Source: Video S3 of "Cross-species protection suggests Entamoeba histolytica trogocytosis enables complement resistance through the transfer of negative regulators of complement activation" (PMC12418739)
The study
The authors let E. histolytica trophozoites ("amoebae", strain HM-1:IMSS) meet cells of different species, then test whether this changes amoeba survival in serum. They are interested in trogocytosis, in which one cell takes bites from another.

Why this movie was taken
Sf9 insect cells were used as a cell type in which the complement pathway is not conserved. Live amoebae labelled with CMFDA (shown blue in the paper's two-colour views) were co-incubated with Sf9 cells labelled with CellTracker Red CMTPX (orange) at 35°C. This file is the single-channel view of the second example. Only orange is seen in the two frames checked, so it appears to be the Sf9 dye channel, with the amoeba dye not displayed. Zeiss LSM 980 with Airyscan2, rapid z stacks shown as a top-down 3D projection. The printed clock runs from 0:00:00.000 to 0:04:32.120 (about 4.5 min). The view is magnified during the movie: the scale bar reads 25 µm at the start and 15 µm at the end.

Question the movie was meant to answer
How do amoebae interact with Sf9 cells, and what happens to the labelled Sf9 material over time?

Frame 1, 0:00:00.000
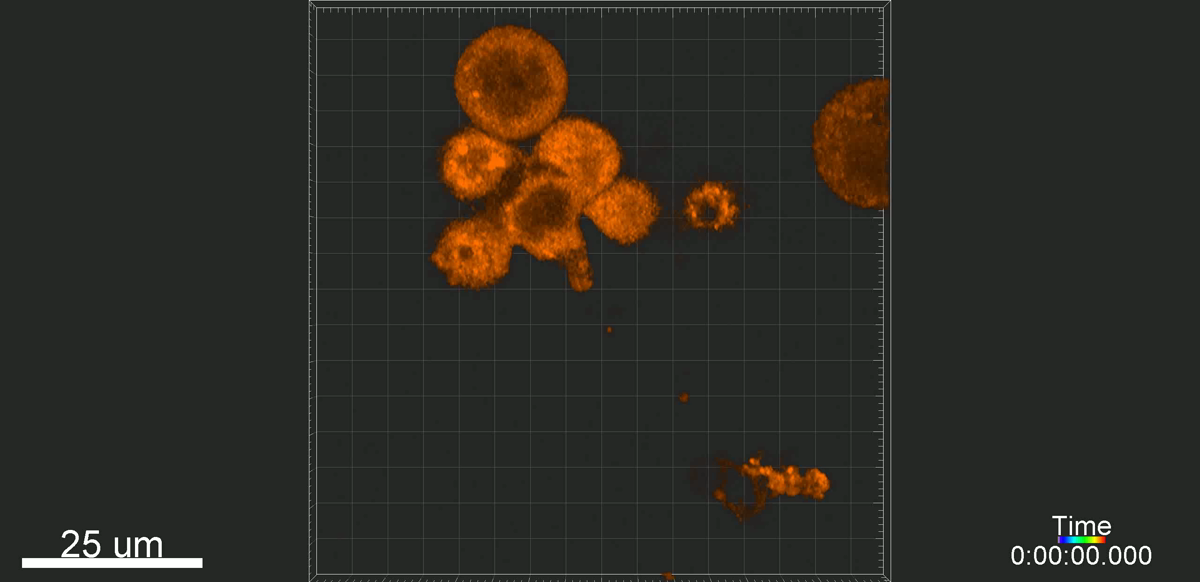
An *E. histolytica* trophozoite is already gripping the Sf9 cluster, although only the Sf9 cells are displayed here, by CMTPX, a dye that reacts with thiols and is retained in cytoplasm. The matched two-channel view of this sequence (Video S2) shows one CMFDA-labelled amoeba against the cluster. With human cells, amoebae attach through their Gal/GalNAc lectin and use actin to ingest bites of living targets (trogocytosis); amoebae that have done so display acquired membrane proteins and resist lysis by human serum (PMC6495370). Sf9 cells test what happens when the donor lacks a conserved complement pathway; this movie can show the feeding, not serum survival.

Most Sf9 cells are still rounded, roughly 10–15 µm across, and keep their dye, so their membranes are probably largely intact; the dimmer centres are probably nuclei. A cell in the cluster extends a blunt process about 6 µm long into apparently empty space. In the matched view this space is amoeba: CMFDA-labelled lobes flank the process on both sides, so feeding has probably begun and a free bleb is unlikely. The beaded material beside a faint ring, away from the cluster, lies outside any CMFDA-labelled body, so it is probably cell debris, not ingested bites.

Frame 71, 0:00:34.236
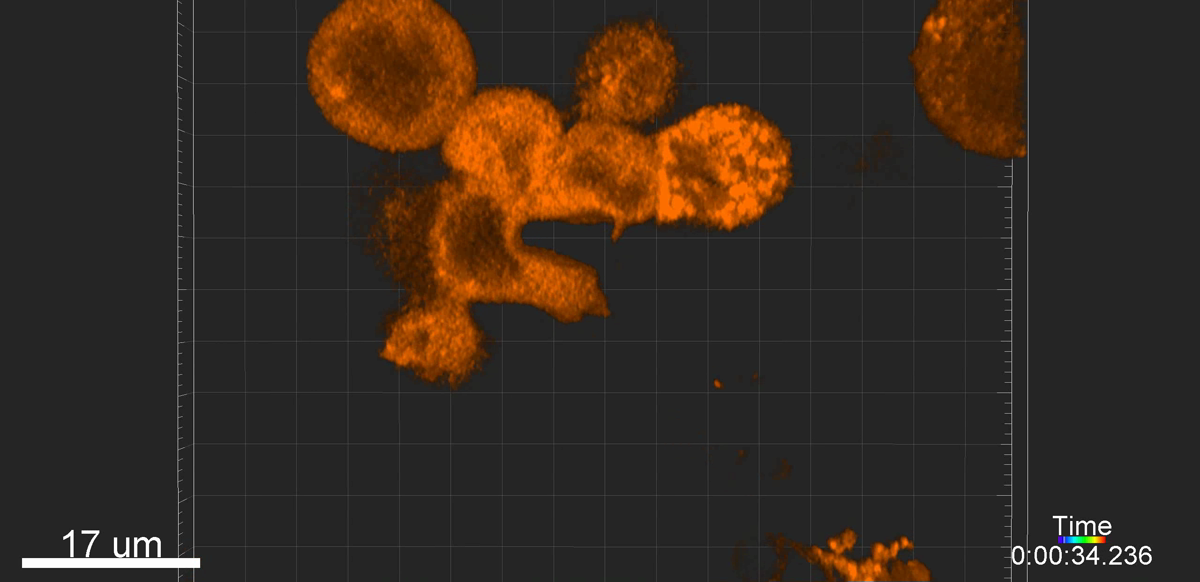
The amoeba is deforming the Sf9 cluster, pulling one process deeper and wedging a lobe between two cells. The process broadens from a narrow finger into a tongue about 5 µm wide, ending in a small point, and swings round over the first 20 s or so. The neighbouring cell flattens along the gap facing it and, from about 17 s, holds a small spike there. In the matched two-channel view a CMFDA-labelled lobe fills this gap and advances along it, with a second lobe on the process's other side. The tongue therefore lies in an amoeba cup, and the flattening is probably the neighbour yielding to the lobe. The force itself, probably from the amoeba's actin cortex, is not reported here. No bite is seen to detach.

The apparently small, ring-like cell widens to about 12 µm, fills in and abuts the cluster; another Sf9 cell emerges while one on the opposite side fades. These are probably cells moving through the imaged depth, not growth or dye loss. The distant beaded material rearranges into branching clumps but stays outside the amoeba, so jostled debris is the better reading.

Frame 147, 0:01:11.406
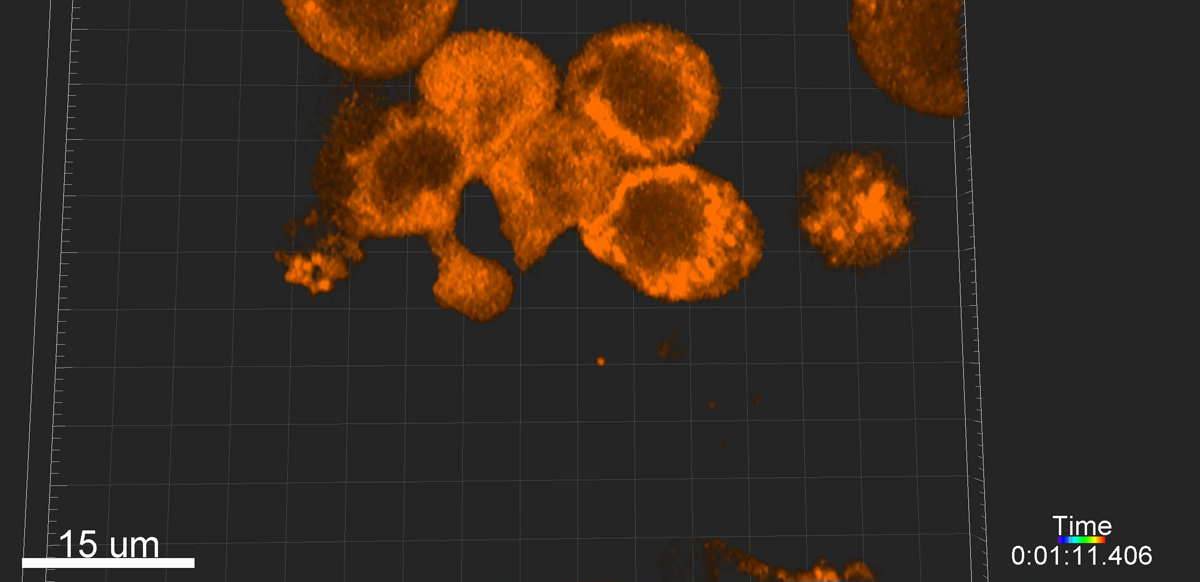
The amoeba is probably now squeezing off a bite: the Sf9 process turns from a broad tongue into a rounded bulb, roughly 6–7 µm across, held to its cell by a neck only about 2 µm wide. The tip's small point is gone by about 46 s, a waist appears near 53 s, and the neck tightens from 59 s to 71 s. In the matched view the bulb lies inside the amoeba's outline, in a pocket where CMFDA is weak, while CMFDA-rich cytoplasm flanks the neck. The neck narrows while neighbouring Sf9 cells enlarge, so a simple depth shift does not explain it. Amoebic trogocytosis needs actin rearrangement (PMC6495370), but a contractile rim at this neck is a guess. The bulb remains attached.

Across the gap, which is still filled by an amoeba lobe, the neighbouring cell's spike becomes a broad cone, suggesting sustained traction. Most cells shrink and then regain width, revealing dark centres, consistent with the cluster shifting in depth. The lowest cell gives way to a clump of bright beads. These lie beside the amoeba, not within it, so fragmentation or movement out of the imaged depth is likelier than ingestion.

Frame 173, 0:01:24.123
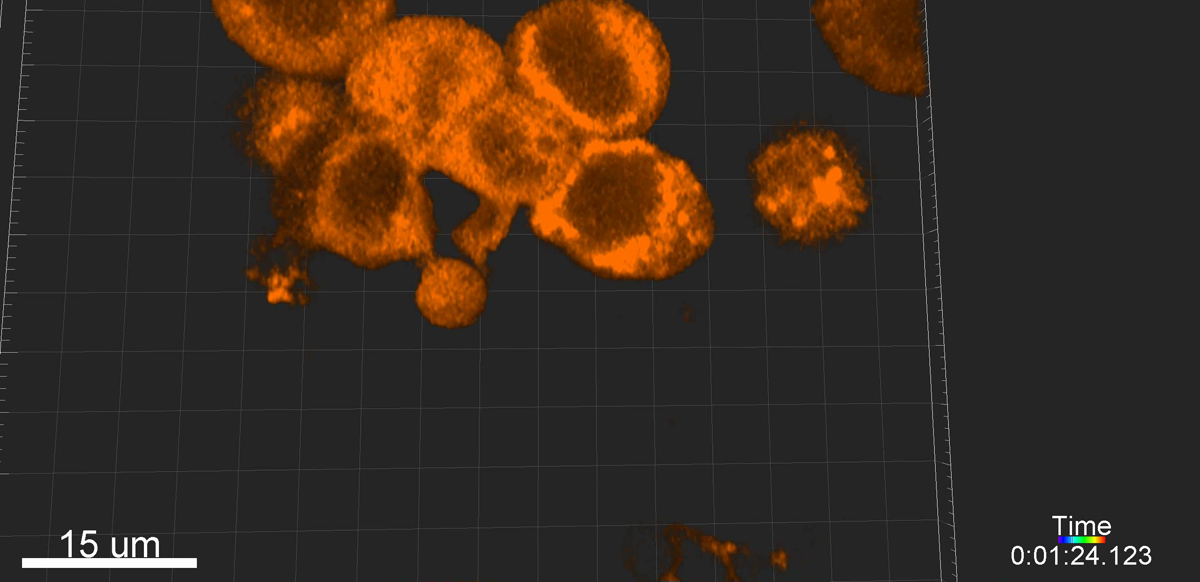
The first bite's neck has become very thin, and the same squeezing seems to be starting on the second Sf9 cell. The neck thins to a faint thread between about 1:14 and 1:18, while the bulb rounds into a sphere about 6 µm across. This rounding suggests that the pull along the neck has relaxed and that membrane tension now sets the shape. The sphere keeps its CMTPX, so cytoplasm is being drawn out with little obvious leakage. In the matched view the sphere lies within the amoeba's outline, yet wispy strands still reach it from its donor, so it is cupped but not shown to be cut.

From about 1:18, the neighbouring cell's cone becomes a hooked process with a waist about 2–3 µm wide, its tip bending toward the bulb and nearly touching it. One CMFDA-labelled amoeba lies under both processes and fills the space between them, so a single trophozoite is working on two donors at once. Both donor cells keep their dye and dark, probably nuclear, centres, which favours nibbling over whole-cell engulfment.

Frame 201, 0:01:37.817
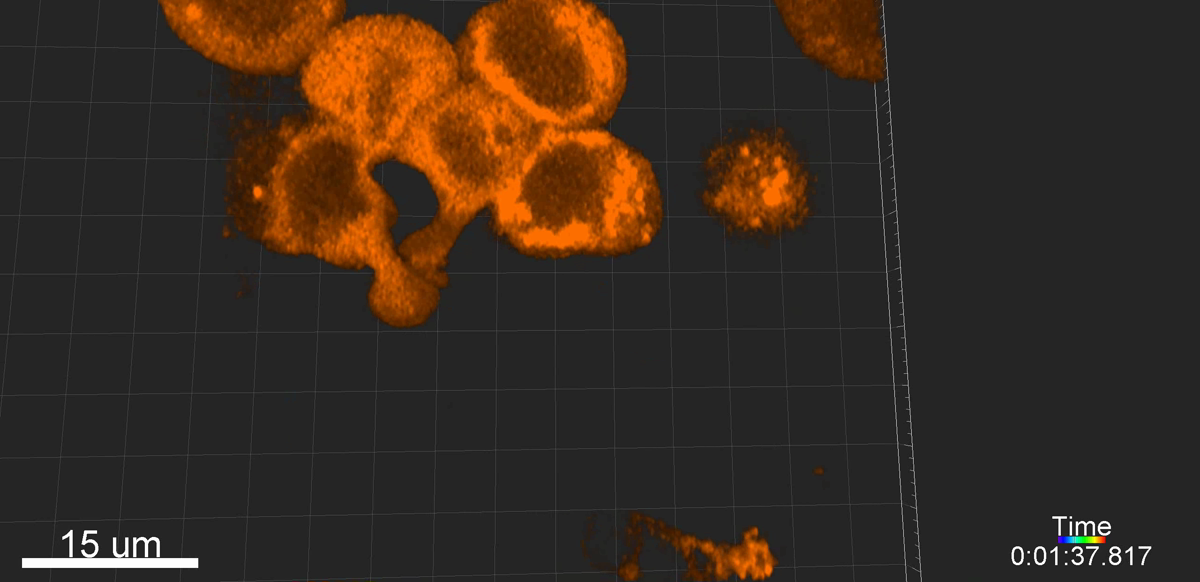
The first bite stays attached: its neck thickens again, and both Sf9 processes now converge on the same point. The thread joining bulb to donor widens from about 1:26–1:28, and by 1:38 the donor tapers into the bulb through a neck about 3 µm wide. The amoeba may have relaxed its squeeze, letting cytoplasm back into the neck. Alternatively, the neck was never that thin and has tilted into the imaged depth; the fading cell and debris on this donor's far side make that plausible.

The second donor's hooked process straightens into a strand about 6–7 µm long, and its tip overlaps the bulb by about 1:33, though contact or fusion cannot be told from overlap. In the matched view one amoeba holds both tips. The dark gap they enclose becomes rounder because an amoeba lobe fills it: CMFDA signal occupies the whole hole. The two donors are therefore being parted and pulled around a pseudopod-like lobe. Both donors keep their dye, and no bite has detached.

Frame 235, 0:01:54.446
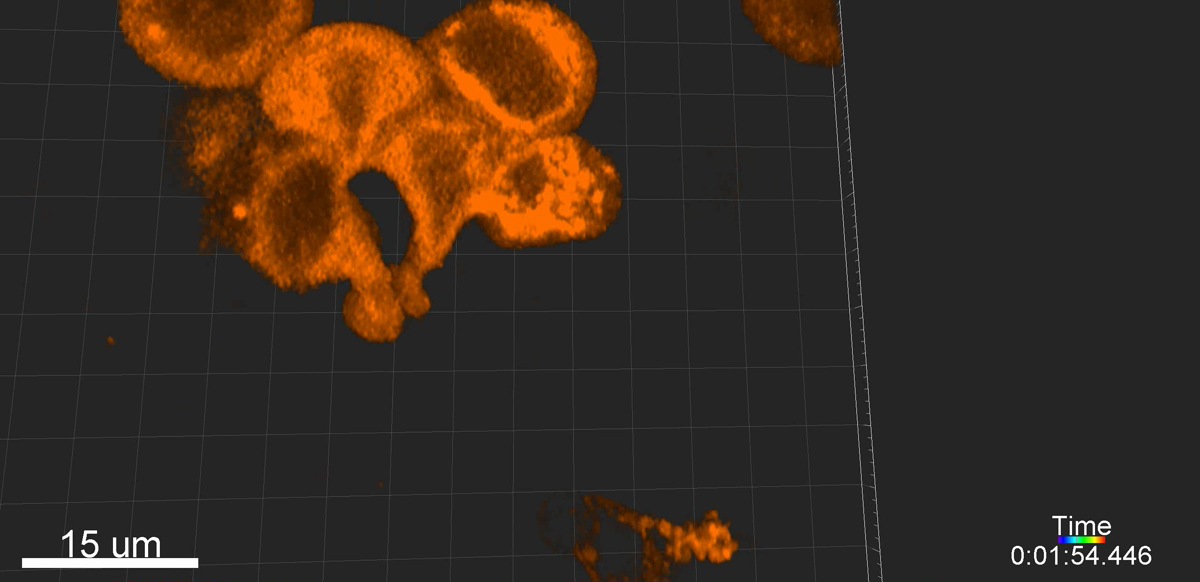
The amoeba now holds two separate Sf9 knobs side by side, because the second process has also formed one. Its strand is smooth until about 1:46. From 1:49 to 1:54 its tip rounds into a bead about 2–3 µm across, behind a neck roughly 2 µm wide. The bead appears separate from the 5 µm bulb of the first donor, which argues against the two processes having fused.

In the matched view both knobs lie within the amoeba's margin, with one CMFDA-labelled lobe filling the teardrop-shaped gap between the donors and a thin arm spreading under the first donor. The amoeba thus both fills the gap and lies beyond it. Neither knob detaches, and both donors keep their dye.

The whole cluster is also travelling. Since the start, the first donor has moved about 15 µm relative to a stationary Sf9 cell at the field's edge and to the distant debris, which excludes stage drift. Towing by the amoeba or flow past a loosely held cluster could do this. The isolated granular cell fades after about 1:46 and a neighbour's dark centre shrinks, as expected if cells also pass through the imaged depth.

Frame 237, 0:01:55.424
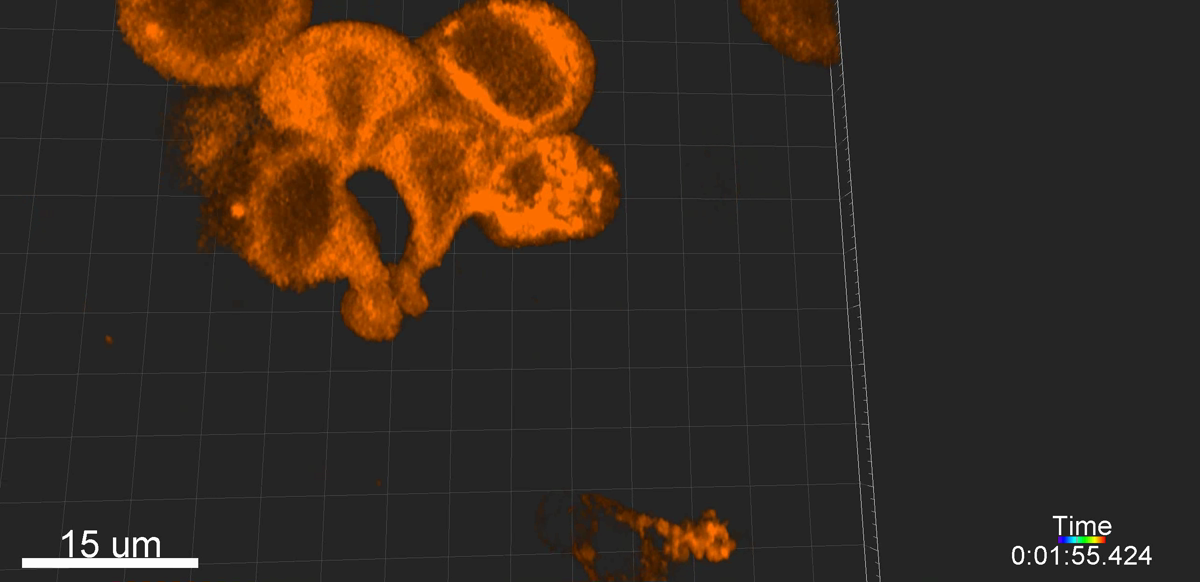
The two Sf9 donors and their knobs do not visibly change over this second: the roughly 5 µm bulb and the smaller bead stay side by side, each still joined to its donor by a neck. The fine grain of the CMTPX signal also repeats almost exactly, because this is one z stack shown again as the view drifts; new stacks arrive only about every 1.7 s. The stillness therefore does not show that the amoeba has paused.

The earlier reshaping took several seconds to tens of seconds, so a one-second interval would reveal little unless a neck snapped, and neither does. The matched view shows one amoeba holding both knobs.

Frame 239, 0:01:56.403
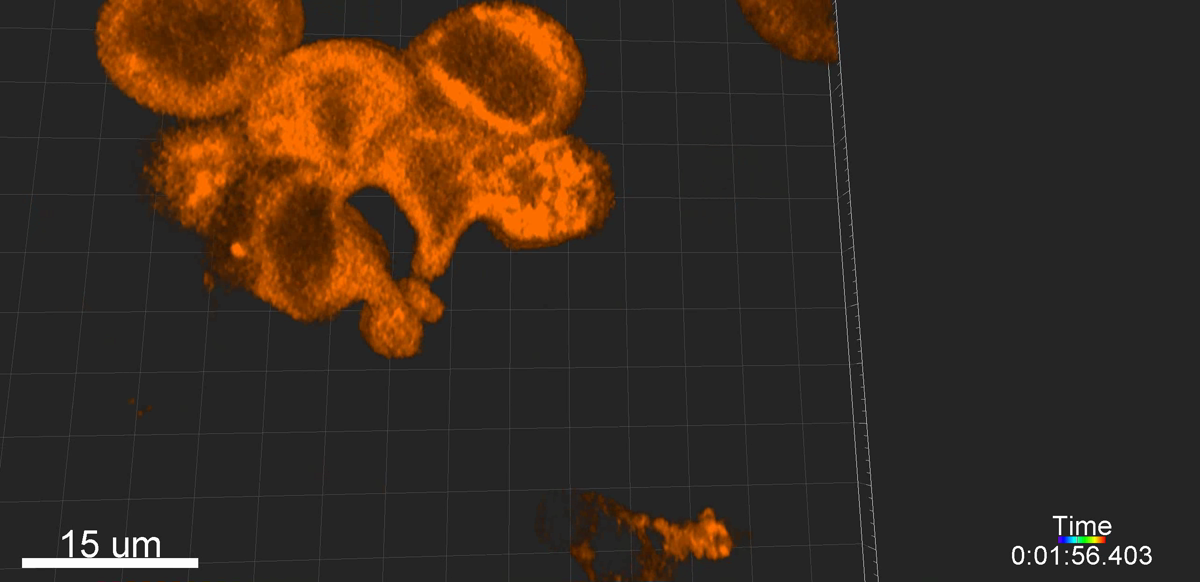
The second Sf9 donor's link to its knob drops below detection, which could be a cut by the amoeba or a thin tether leaving the imaged depth. Its strand, continuous with the bead at 1:55.4, ends in a blunt tip about 2–3 µm wide by 1:55.9, with little or no labelled material bridging to the bead. The two-lobed bead stays against the first donor's bulb rather than following the strand, and in the matched view both knobs remain within the amoeba's margin. One z stack cannot establish scission, especially as the first donor's neck also looked nearly severed and then reopened.

The first bulb keeps its broad neck, and its donor leans farther toward it, reshaping the amoeba-filled gap and suggesting continued traction. All this appears in one step and then holds, so the speed of the change is unknown. The cluster makes one of its largest jumps of the movie in this stack, and the cell beside the first donor brightens as the granular neighbour's dark centre blurs, so a shift in depth is likely. Both donors keep their dye, with no obvious leakage.

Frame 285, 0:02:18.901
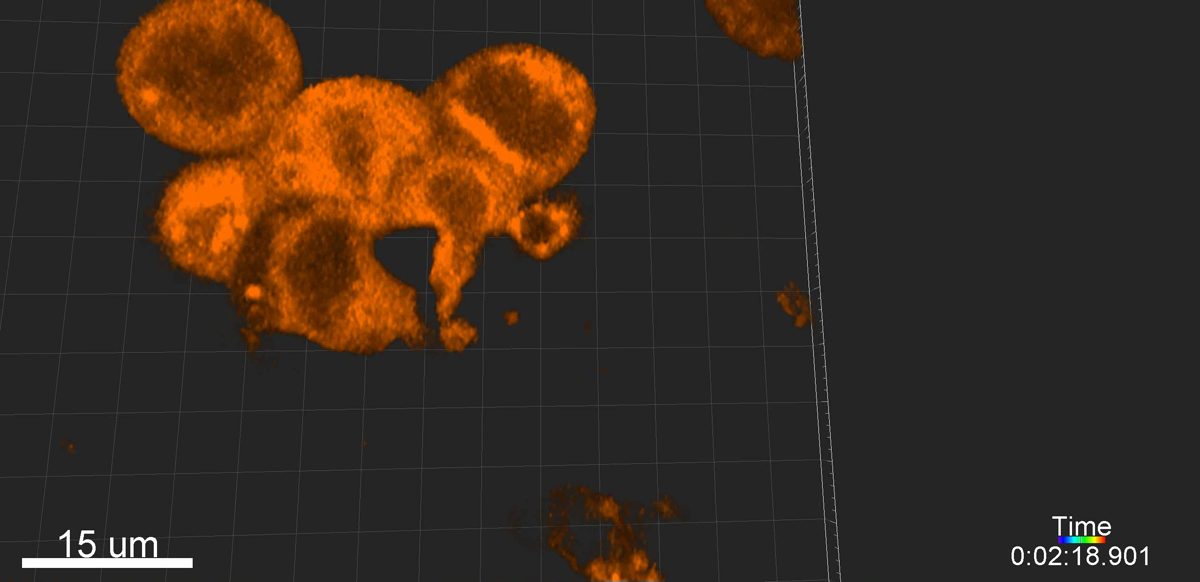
The first Sf9 donor's bulb fades from view, most likely because it moves out of the imaged depth, although release or piecemeal feeding by the amoeba could contribute. Between about 1:56 and 2:08 the bulb turns angular, narrows and dims almost in place, leaving faint specks beside the donor's ragged edge; it neither detaches as a sphere nor visibly pulls back. Over the same time the granular neighbour shrinks from about 12 to a 5–6 µm ring while the cell opposite brightens, as a tilting cluster would. The amoeba still covers the site in the matched view.

A roughly 1 µm labelled fragment becomes clear by 2:00 about 4 µm from the bead. It lies within the amoeba's outline there, so it could be a small ingested bite, but it appears without being seen to leave a donor. A second speck forms at the bulb's tip from about 1:58 and stands slightly apart by 2:01 before it is lost.

The second donor's bead stays with its strand: a faint tether is visible again from about 1:58, and by 2:19 a lumpy process joins them. Continued pull here would explain why this process persists. The donor is a small, dark-centred cell at the strand's root.

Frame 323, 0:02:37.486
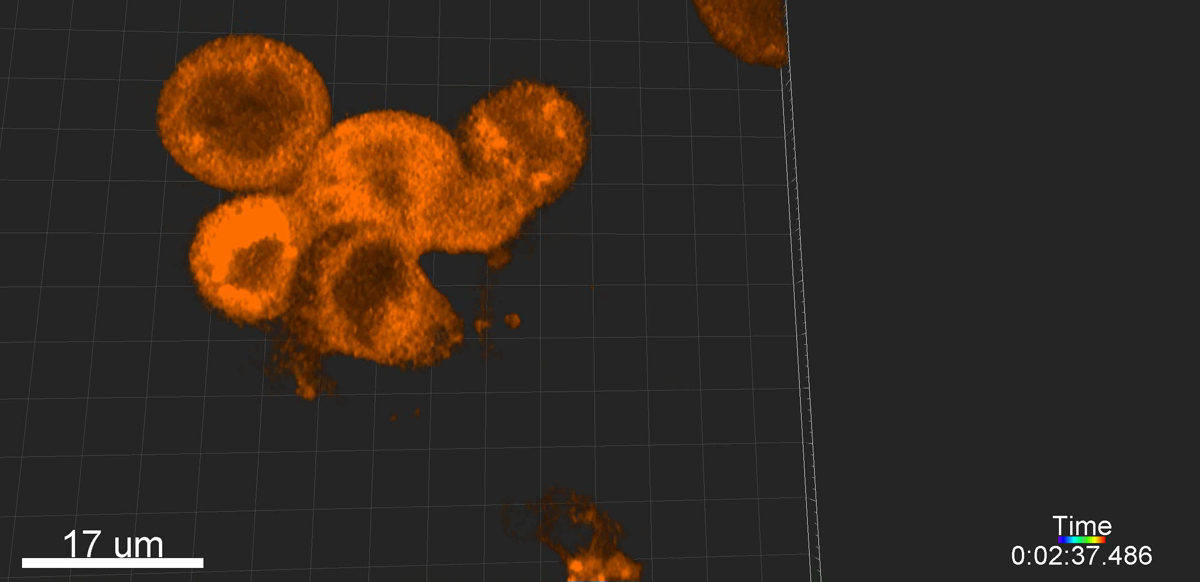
The second Sf9 donor's process fades in place, mostly because it and its donor are leaving the imaged depth. The strand thins from about 3 µm to 1–2 µm between 2:19 and 2:31. By 2:37 it is a faint dotted line about 9 µm long, with a stub at the donor and a roughly 1 µm remnant near its former tip. Its length hardly changes, so this does not look like the recoil of a released process. The donor's own dark centre is lost over the same seconds, the granular neighbour fades out by about 2:34, the adjoining rounded cell narrows from about 15 to 12 µm and the opposite cell brightens, all as expected from tilt. Some draining of a held tether is still possible.

In the matched view the dotted line crosses CMFDA-labelled amoeba from end to end, so the tether still lies in the amoeba's grip. The earlier fragment persists within the amoeba's outline beside the new remnant. Both could be small bites, but neither is seen being cut. The first donor stays tapered and ragged but keeps its dye and dark centre, with an amoeba arm along its edge, while wispy material spreads on its far side, outside the amoeba.

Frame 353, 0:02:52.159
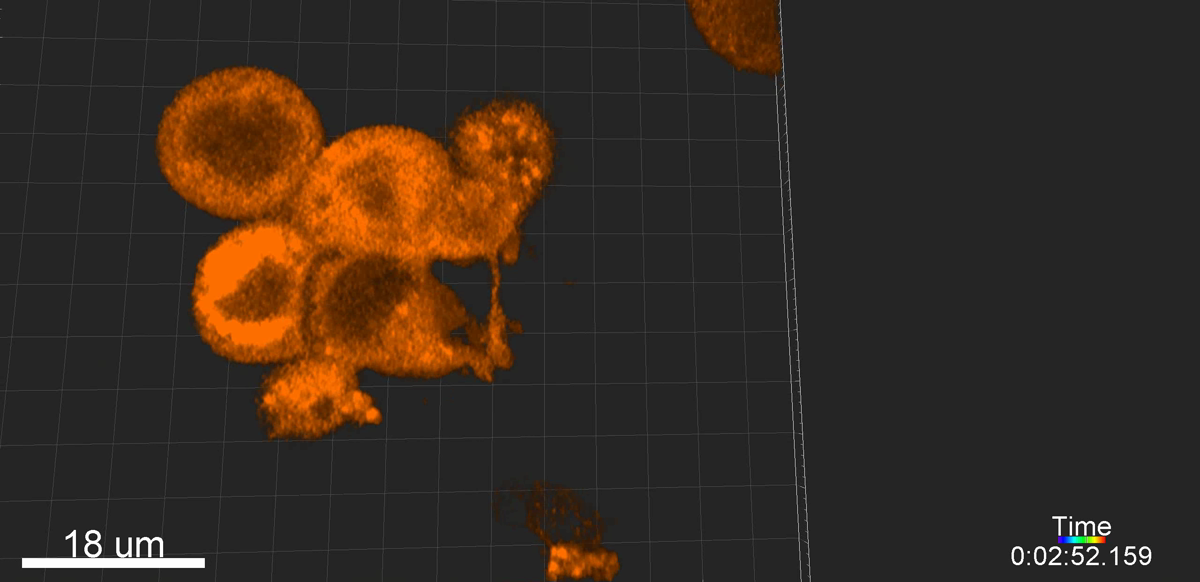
The second Sf9 donor has kept its tether. The dotted remnant nearly vanishes by 2:42, reappears from about 2:47, and by 2:52 is a continuous strand roughly 1 µm wide and 10 µm long. Its nearly unchanged span and straight course suggest that it is held taut. In the matched view the strand runs along the amoeba, between its main body and the lobe filling the gap, with its foot in the amoeba's margin.

The first donor's ragged edge splits into short prongs from about 2:42, and these lengthen until they meet or overlap the strand's foot, around a small hole that the amoeba also occupies. Renewed pulling at the same site would explain this; the strand and prongs rising into view together would explain part of it. No bite is seen to separate.

The wispy material on this donor's far side fills in as a granular, beaded body about 8 µm tall. An amoeba arm passes along one side, but no CMFDA-labelled body encloses it, so it is an Sf9 cell or cell remains, perhaps the lowest cell returning to the imaged depth, rather than bites inside an amoeba. The bright neighbour widens while the rounded cell opposite shrinks, supporting continued tilt.

